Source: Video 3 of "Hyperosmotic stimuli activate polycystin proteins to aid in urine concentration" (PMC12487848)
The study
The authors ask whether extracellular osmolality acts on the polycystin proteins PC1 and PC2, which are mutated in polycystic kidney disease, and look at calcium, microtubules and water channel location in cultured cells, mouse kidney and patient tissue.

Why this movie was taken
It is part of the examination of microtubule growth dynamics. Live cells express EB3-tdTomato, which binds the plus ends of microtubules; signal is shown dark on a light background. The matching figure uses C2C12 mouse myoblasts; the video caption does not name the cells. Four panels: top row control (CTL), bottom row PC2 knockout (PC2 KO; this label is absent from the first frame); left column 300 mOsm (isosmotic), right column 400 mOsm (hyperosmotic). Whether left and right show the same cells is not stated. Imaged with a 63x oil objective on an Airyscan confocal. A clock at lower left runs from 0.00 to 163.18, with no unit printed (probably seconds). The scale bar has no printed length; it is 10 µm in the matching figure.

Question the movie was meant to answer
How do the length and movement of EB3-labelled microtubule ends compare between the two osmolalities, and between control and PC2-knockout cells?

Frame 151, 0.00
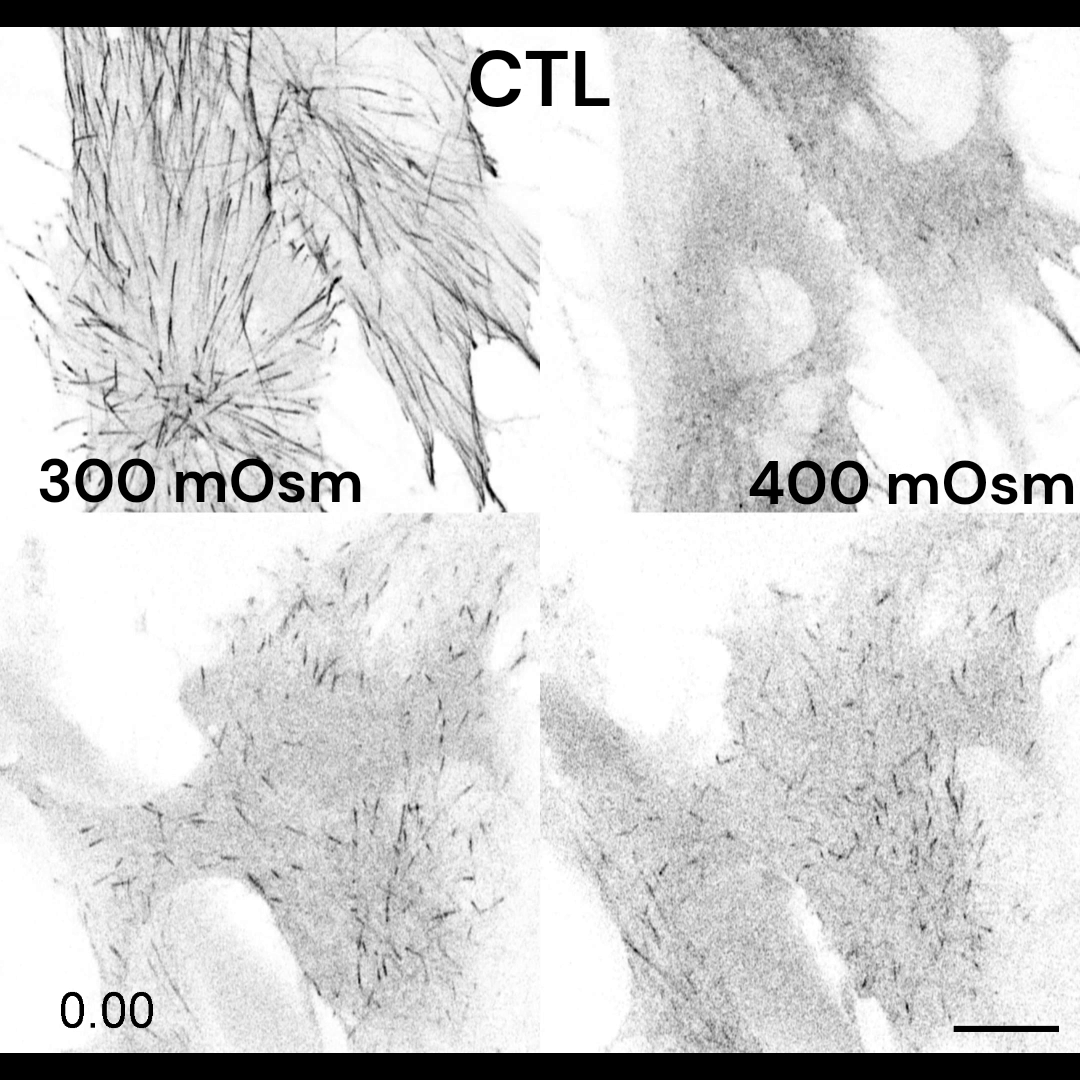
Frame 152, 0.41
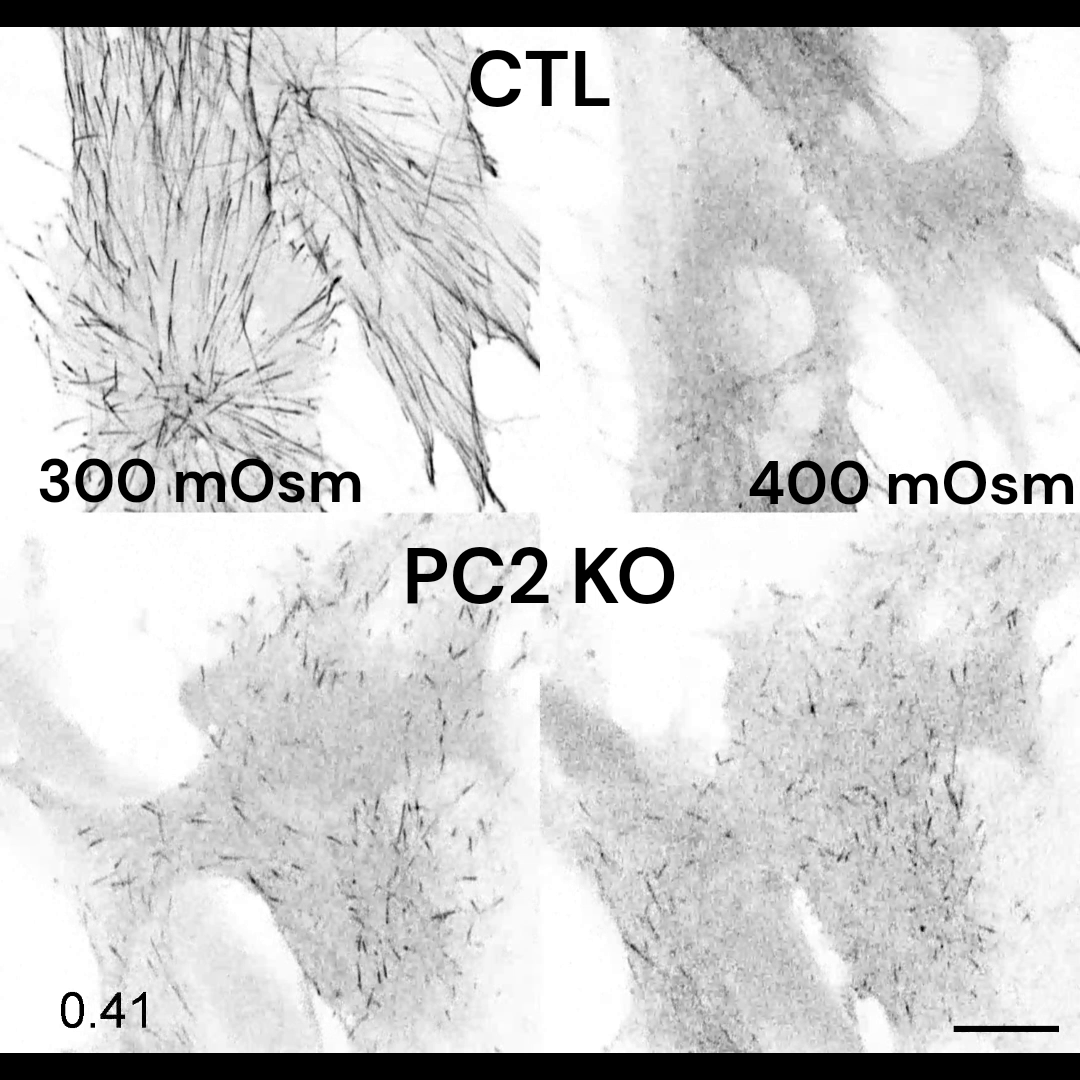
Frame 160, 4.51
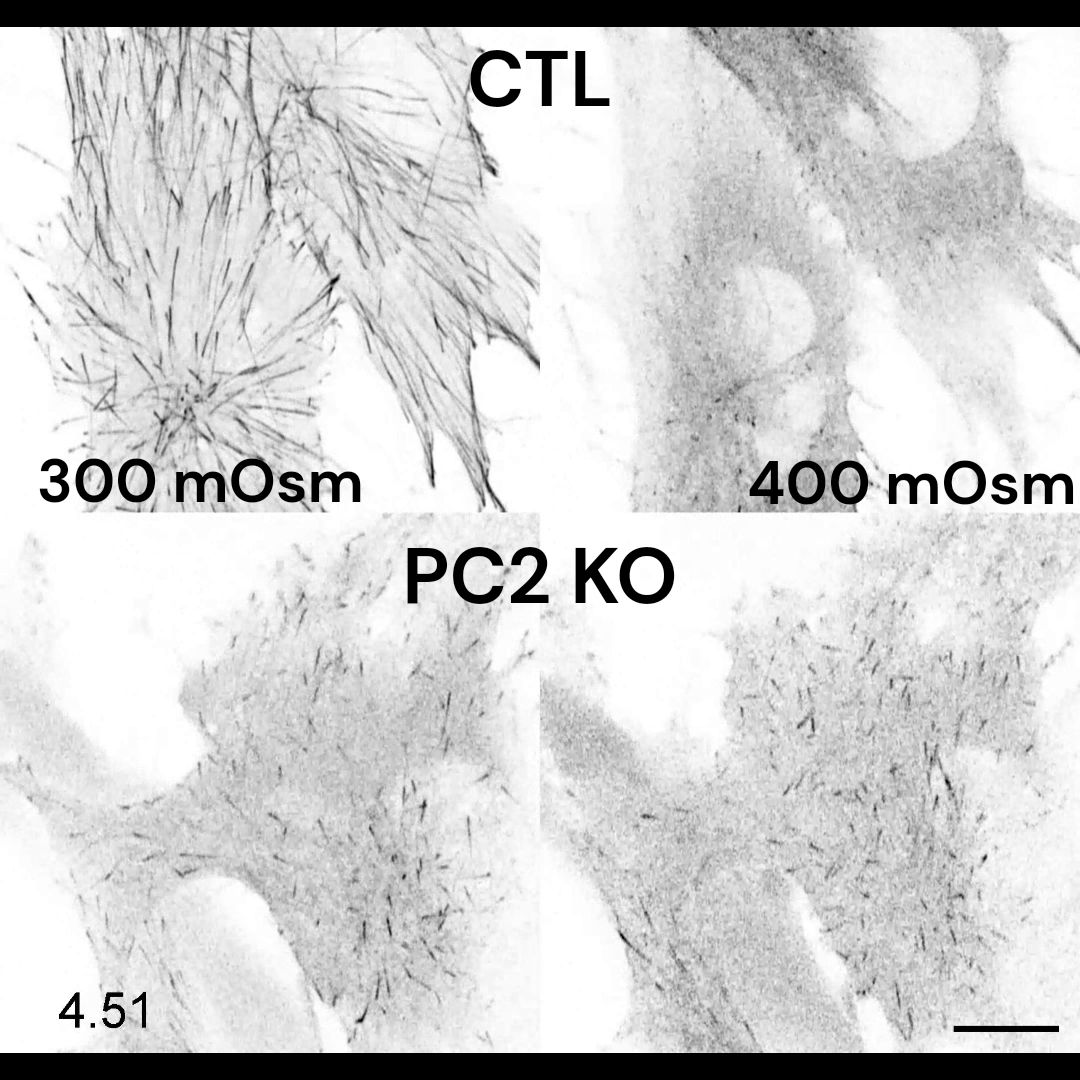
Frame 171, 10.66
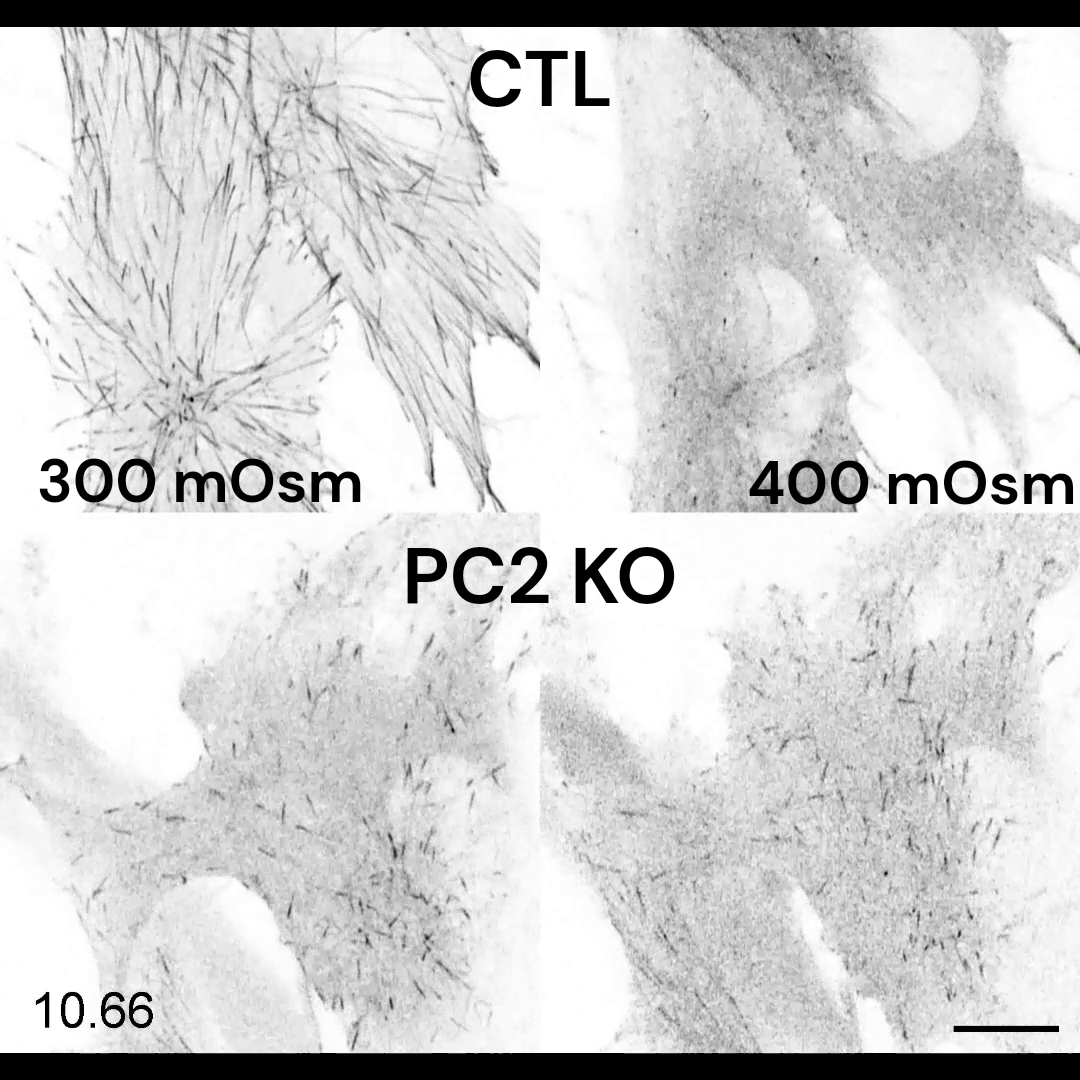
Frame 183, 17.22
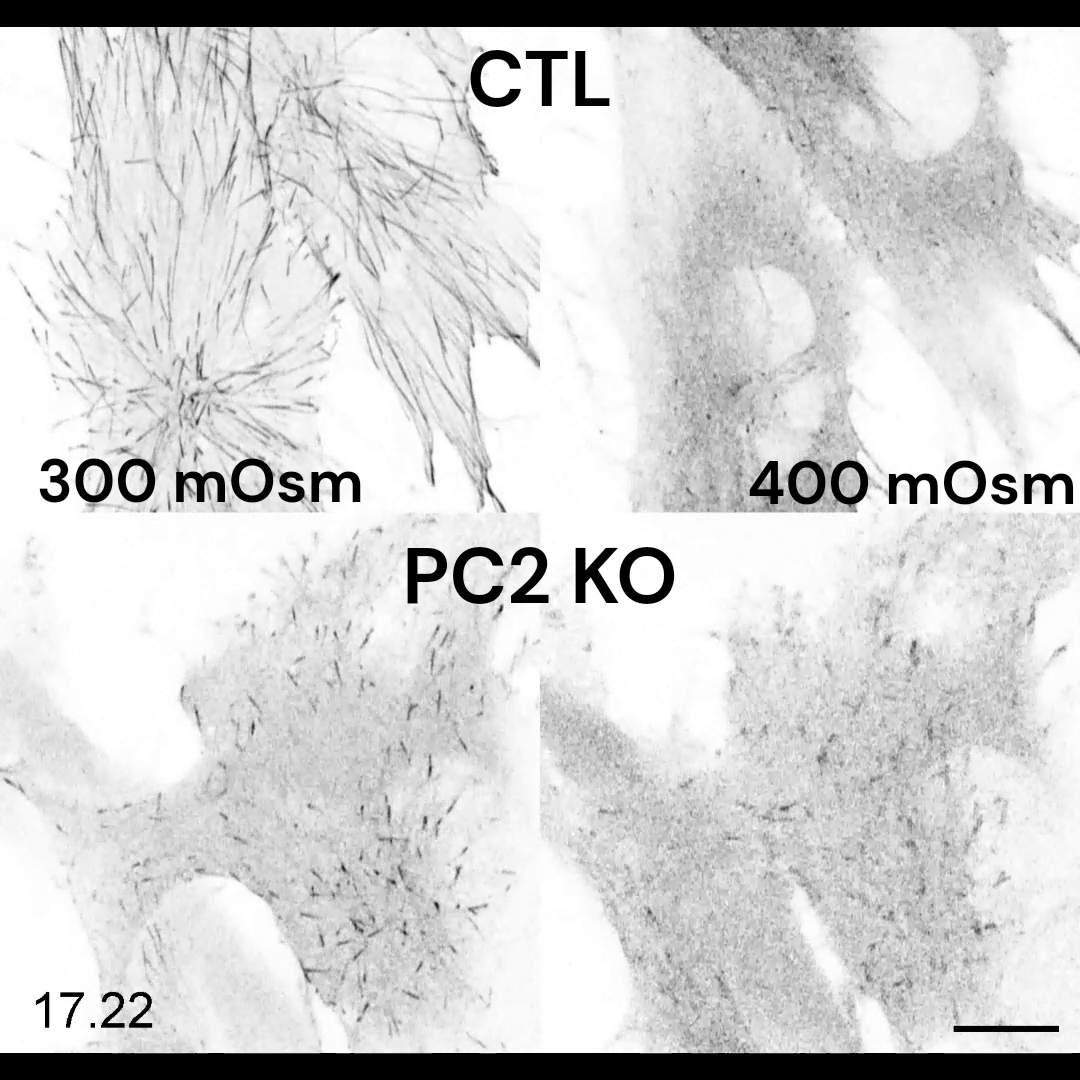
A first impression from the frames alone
Control plus ends keep EB3 much longer than knockout ends although they grow no faster. Seen: control streaks near the focus are discrete moving caps about 2 µm long, against about 1 µm in knockout cells. The notes measured about 0.21 µm/s in control and 0.27-0.30 µm/s in knockout, with EB3 half-decay of about 7 s against about 2 s (clock in seconds, bar 10 µm). Known: at a fixed lattice maturation rate, faster growth should give longer comets, so the order here is reversed. Inference: losing PC2 may speed maturation of the GTP cap or change EB3 affinity, for example through calcium or kinase signalling. Higher EB3 expression in the control, saturating the lattice, is the main rival.

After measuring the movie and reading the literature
Slow growing control microtubule ends hold EB3 longer
In one movie, growing microtubule tips in two unstressed control cells stay coated with the marker EB3 about three times longer than in one field of PC2-knockout cells although they grow more slowly, but two salt-stressed control cells resemble the knockouts, and the paper already tabulates the lengths, speeds and durations behind this.

What is missing comes first: EB3 level could not be matched in absolute terms, PC2 was not restored, and no second movie shows EB3. The sample is one movie, with two isosmotic control regions, two hyperosmotic ones and one knockout field, apparently filmed before and after.

Within that sample the observation holds. I followed growing ends and measured how fast EB3 left each point they had passed. In isosmotic control cells half was lost in 5.6-7.0 s; in the knockout field, at either osmolality, in 2.1-2.5 s. Blur-corrected time constants were 6.9 against 2.1-2.3 s. The control ends were slower: 0.18 against 0.26-0.33 µm/s by one tracker, 0.30 against 0.40-0.45 by another. Matching events for speed and for comet brightness over cytosol left 6.5 against about 2 s.

One panel was left out of the first comparison. Control cells at 400 mOsm grow no faster than isosmotic ones, yet lose EB3 in about 2.5 s, 1.7 and 3.3 s in the two regions. Short residence is therefore not peculiar to PC2 loss. Two seconds is also the published EB3 value in another cell line. The outlier is isosmotic control.

Several measurements cut against a genetic reading. Cells within one condition differ by up to twofold, and inside the isosmotic control residence climbs from 3.9 to 8.6 s as comets stand out more from the cytosol, which could reflect reporter dose or binding state. That panel also fades 5 to more than 20 times faster at first, so it was probably imaged differently. The long tail is not made by fading, which would shorten it. The movie also departs from Figure 5C: hyperosmotic control is not faster, and knockout ends speed up at 400 mOsm.

The paper already holds the result. Figure 5B-C and Supplemental Table 2 give isosmotic control comets of 3.08 µm at 0.18 µm/s lasting 32 s, and knockout comets of 1.40 µm at 0.56 µm/s lasting 9 s. The text reports 'shorter and faster' comets in line with MAP4 phosphorylation. It does not separate residence from speed. Decoupling of comet length from speed is known in mitosis, and long comets with suppressed dynamics under VEGF.

Seen: longer EB3 residence in two isosmotic control regions. Untested: its cause. Matching EB3 level and re-expressing PC2 would decide it.

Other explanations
1. Reporter dose or binding state (about 33%, may coexist). EB3-tdTomato is transiently transfected. For: faint labelling along filaments in CTL300; comet p99 over cytosol 4.0-4.4 against about 2 elsewhere early on; tau rises with comet/cytosol in CTL300, 3.9 to 8.6 s, but not in the knockout panels. Against: plain saturation should raise cytosol relative to comets; decay does not rise with local cytosol; at matched ratio and speed the gap stays, 6.5 against about 2 s. A ratio is not a dose, so this is not excluded.
2. Different imaging or light damage (about 10%). For: early cytosolic fading 0.025-0.03/s in CTL300 against 0.001-0.005/s elsewhere. Against: decay does not shorten as signal fades (4.9, 5.4, 7.2, 6.2 s) and linked-spot speed is steady. Fading cannot create the long tail: raw early tau is 5.8 s, and a crude correction only lengthens it (14.9 s, overcorrected because it also scales background). Damage before or at the start is not excluded.
3. Different frame interval behind one clock (about 5-10%). The paper's CTL400 and KO300 speeds (0.35, 0.56) are about twice the linked-spot ones, but with the edge detector (0.20, 0.40) the mismatch is not a clean factor and CTL300 (0.30) is then above 0.18. A shorter interval would make their decay shorter still. No internal time ruler exists.
4. Magnification (about 3% for the movie): Figure 5A prints very different 10 µm bars for CTL and KO, but movie comet widths are equal and decay at a point does not depend on scale.

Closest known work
Nearest: PMC12487848 (source, opened): same length, velocity and duration contrast. Left as new here is only residence measured at a fixed point and at matched speed, in one movie.
PMC8606533 (opened): EB3 in HT1080, decoration time about 2 s, length rises with growth speed. Matches KO and CTL400; CTL300 departs.
PMC13322201 (opened): EB1 comet length at matched growth rates falls in mitosis, read as changed cap size. Same kind of decoupling; different cause, protein and cells.
PMC3672205 (opened): VEGF suppresses microtubule dynamics while lengthening EB1 comets by 40%, with lattice staining in about 20% of cells. Same pairing; lengths by immunofluorescence.
PMC7018511 (abstract only): slower GTP hydrolysis extends caps.
PMC4437554 (opened; no match for EB1, EB3 or comet): polycystin-1 and microtubules.
Searches in checks found no paper on polycystin and EB decay time.

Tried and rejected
Tracker noise: shuffled null nearly empty. Speed as cause: speed-matched decay still differs. Comet contrast as whole cause: gap stays after matching ratio and speed, though contrast matters within CTL300. Unequal zoom: comet widths equal. Repeated frames: none. Bleaching as source of the long tail: wrong direction. The dimmest CTL300 quartile reads 4.2 s with a -0.43 plateau, so background contaminates it; the others read 6.3-7.6 s. Counting KO300 and KO400 as independent: rejected, same field. A property of all control cells: rejected, 2 of 2 CTL400 regions are fast.

